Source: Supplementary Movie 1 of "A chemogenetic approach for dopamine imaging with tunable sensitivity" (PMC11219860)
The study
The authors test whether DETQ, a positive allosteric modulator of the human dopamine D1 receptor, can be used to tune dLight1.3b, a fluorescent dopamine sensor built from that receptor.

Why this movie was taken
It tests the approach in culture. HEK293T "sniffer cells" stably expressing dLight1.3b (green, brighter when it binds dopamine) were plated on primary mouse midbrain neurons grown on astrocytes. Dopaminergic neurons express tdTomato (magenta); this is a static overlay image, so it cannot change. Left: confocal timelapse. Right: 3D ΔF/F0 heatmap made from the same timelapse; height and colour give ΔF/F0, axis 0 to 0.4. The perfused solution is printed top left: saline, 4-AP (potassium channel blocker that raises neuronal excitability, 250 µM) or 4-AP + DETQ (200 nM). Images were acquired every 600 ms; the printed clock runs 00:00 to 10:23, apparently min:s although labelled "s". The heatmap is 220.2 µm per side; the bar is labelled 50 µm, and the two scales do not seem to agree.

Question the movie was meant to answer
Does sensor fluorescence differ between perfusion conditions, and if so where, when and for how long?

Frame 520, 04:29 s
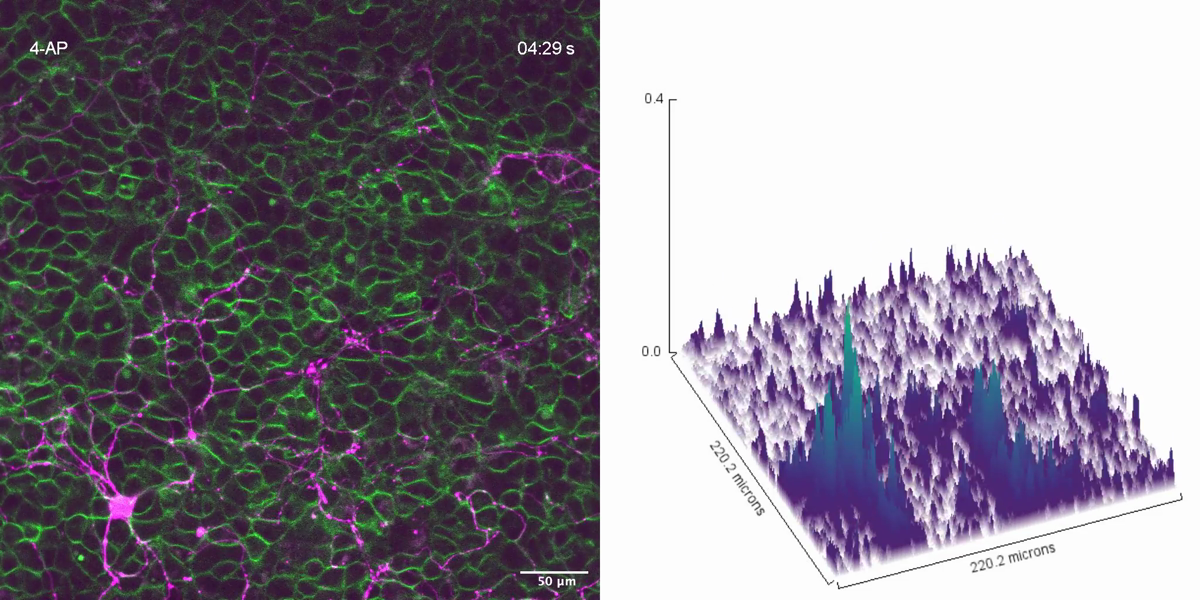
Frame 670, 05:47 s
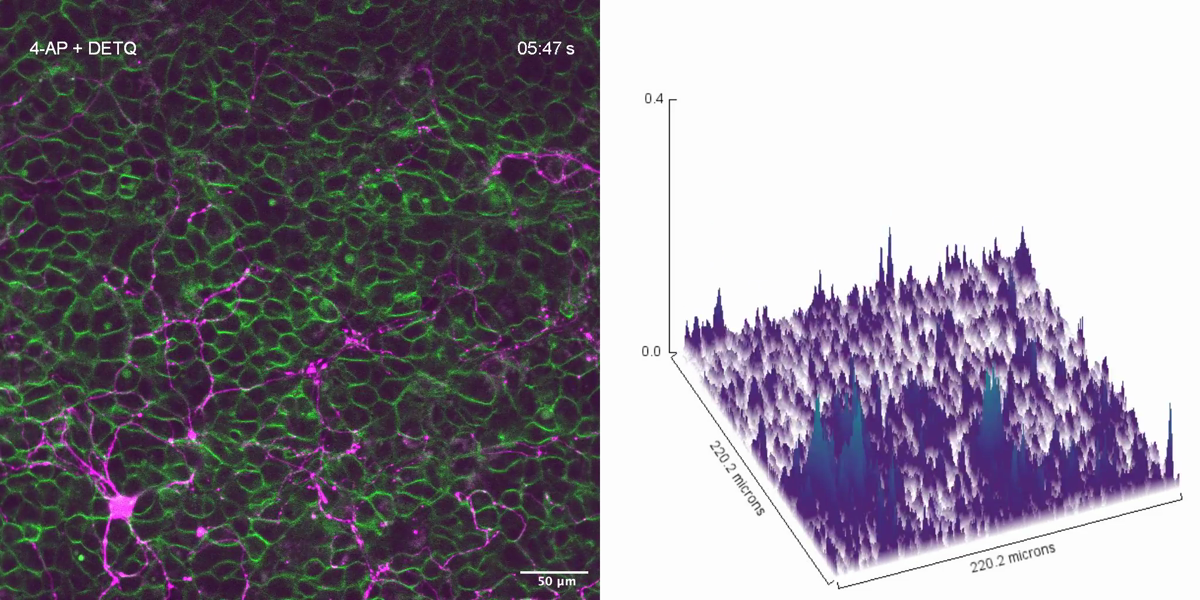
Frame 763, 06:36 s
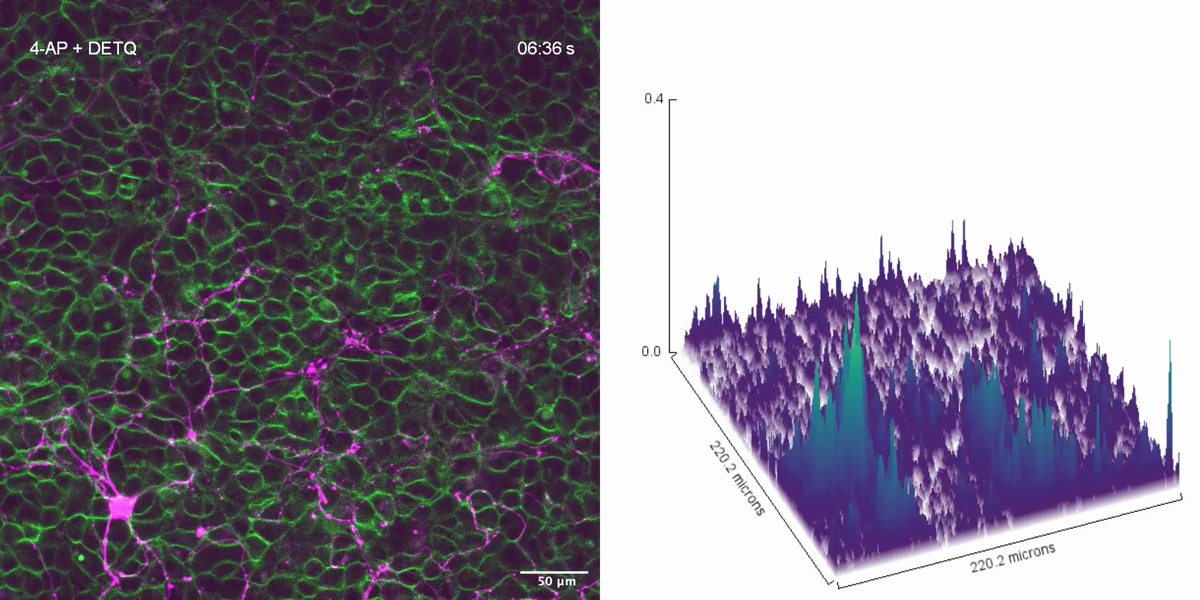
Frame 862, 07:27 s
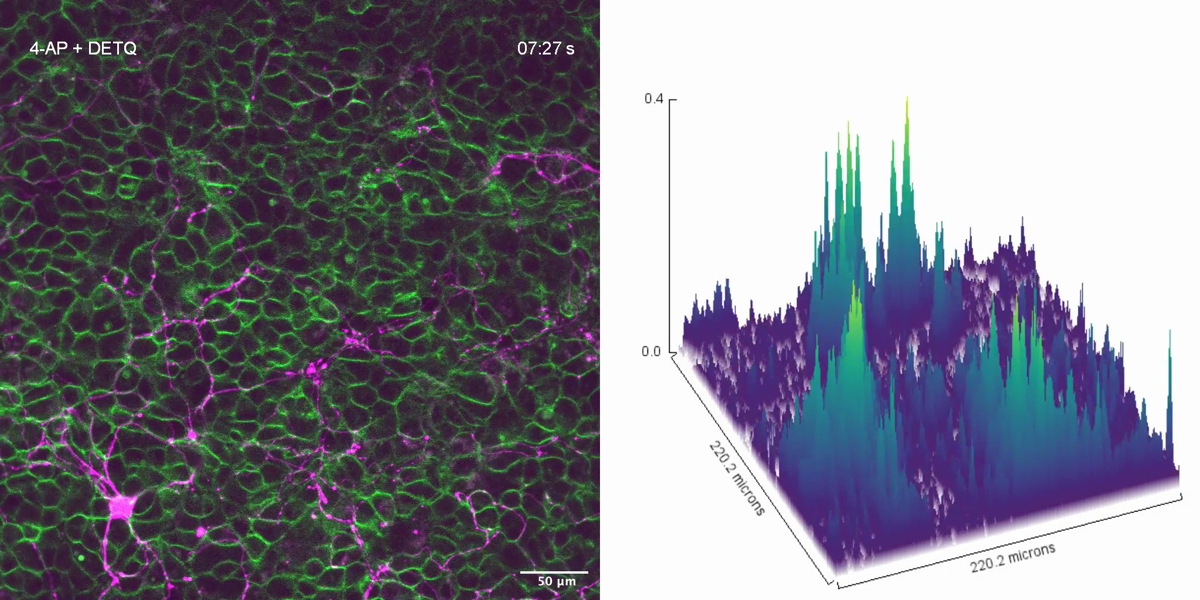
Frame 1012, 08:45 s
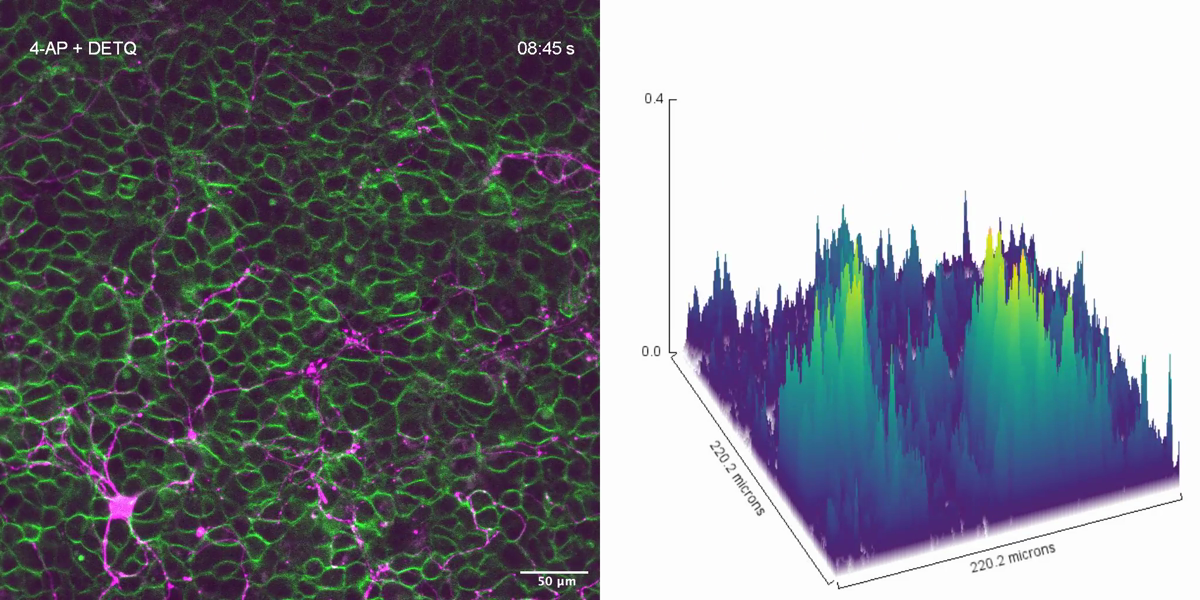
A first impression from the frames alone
DETQ slows the fall of each dopamine pulse without enlarging its step, as if the sensor were integrating brief dopamine pulses. Notes 8 and 10: central pulses keep about the same step size and rate after DETQ, while the floor between them rises about sixfold. At the upper-right process the decay slows from about 2 s to about 4 to 5 s. dLight1.3b is known to have a range well above 0.4 ΔF/F0, so the sensor as a whole is probably far from saturated. An equilibrium sensor with several-fold higher affinity should then give clearly larger steps. Unchanged steps with slower decay are what one expects if each dopamine pulse is too brief for binding to reach equilibrium, and DETQ mainly slows unbinding while the on-rate stays the same. If so, DETQ would amplify sustained or repeated release much more than single events, so the gain would depend on firing pattern. Local saturation right at the release site, a smaller dopamine pulse offset by higher sensitivity, or slower clearance remain possible. The kinetic reading is inference.

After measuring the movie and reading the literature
Dopamine booster lifts floor, not pulses, at one process
In one culture the drug DETQ raised the dopamine sensor's background about fivefold at a busy nerve process while single pulses kept their size, but pulses grew at two of eight sites measured, and brief dopamine puffs elsewhere in the paper gave larger signals, so very short pulses are probably not the reason.

What the claim most needs cannot be done here: calibrated puffs and binding rates with and without DETQ. What follows is one field in one culture, and every statement of cause is inference.

Along the central dopaminergic process, sniffer cells flicker about ten times a minute in 4-AP. The first reader saw that DETQ leaves each flicker the same size while the level between flickers climbs. At that process this holds: the median step is 0.106 (23 events) in 4-AP and 0.098 (34 events) with DETQ, at the same rate, while the mean signal rises 4.6-fold. Artificially enlarged pulses were recovered at their enlarged size, so a true gain would have shown. Across the field, steps were unchanged at 5 of 8 sites, smaller at 1 and larger at 2, and several unchanged sites fire together. Decay slows at the bottom left (3 events in each condition) and perhaps the upper right (2 against 6), but only slightly at the central site, with overlapping intervals.

The proposed cause is that pulses are too brief for binding to equilibrate and DETQ only slows unbinding. With published dLight1.3b rates, sampled like the movie, that model predicts steps 2.6-3.1 times larger and much more slowing than seen. Decays with DETQ from about 5 to 23 s do not fit one off-rate. In slices, the paper's 5 ms puffs and 0.5 ms shocks gave several-fold larger peaks with DETQ (Fig. 3), which is the result the first reader said would refute the idea, though not in this preparation.

My preferred account, at about 40%, is higher sensor gain offset by smaller dopamine pulses. Steps ran down in 4-AP at three sites and rose again with DETQ at two. Against it, the pre-DETQ fall is only about 1.5-fold where 3-4 fold is needed, is not significant at two of four central sites, and steps did not recover at others. The unchanged step footprint, which I first took as evidence against local saturation, has too wide an error to count; saturation stays at about 25%.

The paper plots this field in Fig. 2c: ROI 4 shows similar pulses on a rising floor, ROIs 8 and 10 larger and slower ones. It quantifies baseline and event number, not pulse size or decay in culture, and reports slower decay with DETQ elsewhere. What is left as new is small: an uncommented feature of a plotted trace, with no known cause.

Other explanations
1. Kinetic integration, on-rate fixed and off-rate slowed (first reader): about 15%. For: unchanged steps at 5 of 8 sites; published dLight1.3b koff 115/min divided by 7.5 gives tau near 4 s; true peak gain would be only 1.2 for 50 ms pulses. Against: sampled as here, the model predicts 2.6-3.1x larger steps and, for very brief pulses, loss at 1.6 s going from 0.95 to 0.32; I measure 0.92x and 0.60 to 0.51 at cA. A slower 4-AP off-rate (0.45/s) still predicts 1.4x and a loss of 0.08. With DETQ, decay spans about 5 s (cA, ur3) to 8-23 s (r10, bl), not one off-rate. The paper's 5 ms puffs and 0.5 ms shocks gave several-fold larger peaks in slices; that is slice tissue, not this culture.

2. Local saturation at the release site: about 25%. For: high floor; three of four r10 peaks near 0.245 from different floors; recovery with DETQ only 1.4x. Against: step does not shrink with floor at cA with DETQ (rho -0.07); sensor range about 10 ΔF/F0. The footprint test is too noisy to exclude it.

3. Slower clearance or longer bursts: about 15%. For: r10 decay lengthens from 8 to 23 s. Against: uptake unchanged by DETQ in slices; does not itself hold the step constant.

4. Sampling, detection or display artefact: about 5%. For: 1.56 s sampling, uncalibrated display. Against: injected gains are recovered and top-3-per-minute steps agree (0.151, 0.170).

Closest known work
PMC11219860 (opened; source, nearest): same drug, sensor and field; reports baseline rise and more events here, and slower decay with larger peaks in slices and in vivo. Left as new: only that single-pulse size did not rise at 5 of 8 co-firing or overlapping sites, which Fig. 2c ROI 4 already shows without comment.

PMC9187629 (opened): dLight1.3b sniffer cells, kon 7.17e7 per M per min, koff 115 per min, EC50 2.1 µM; no DETQ.

PMC10517008 (opened, passages): sensor on/off rates can shape dLight decay; no modulator.

PMC7672611 (opened, passages): guide to sensor affinity and kinetics; no modulator.

PMC5193077 (abstract opening only): DETQ shifts human D1 cAMP response 21-fold; not kinetic.

PMC4630588 (abstract opening only): calcium indicators with limiting kinetics show apparent saturation and integration; same kind of effect, other sensor.

Six searches found no on- or off-rate of dLight with DETQ.

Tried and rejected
Exponential fits to central pulses: too sparse and unstable (0.3 to 60 s), so I used fraction lost at 1.6 s. Fraction remaining at 3-8 s drifts with the floor. An autocorrelation decay was computed but its output was truncated and is not used. Step footprint as evidence against saturation: bootstrap CI too wide, so downgraded. Release run-down as a uniform effect: significant only at some sites. Pulse summation as the sole source of the floor: needs tau near 28 s (arithmetic), yet in a pause after frame 1123 the signal fell from 0.49 to 0.19, so pulses do carry part of the floor. New small events diluting the median: top-3-per-minute steps at cA agree, 0.151 and 0.170. The heatmap panel is a perspective rendering and was not measured.

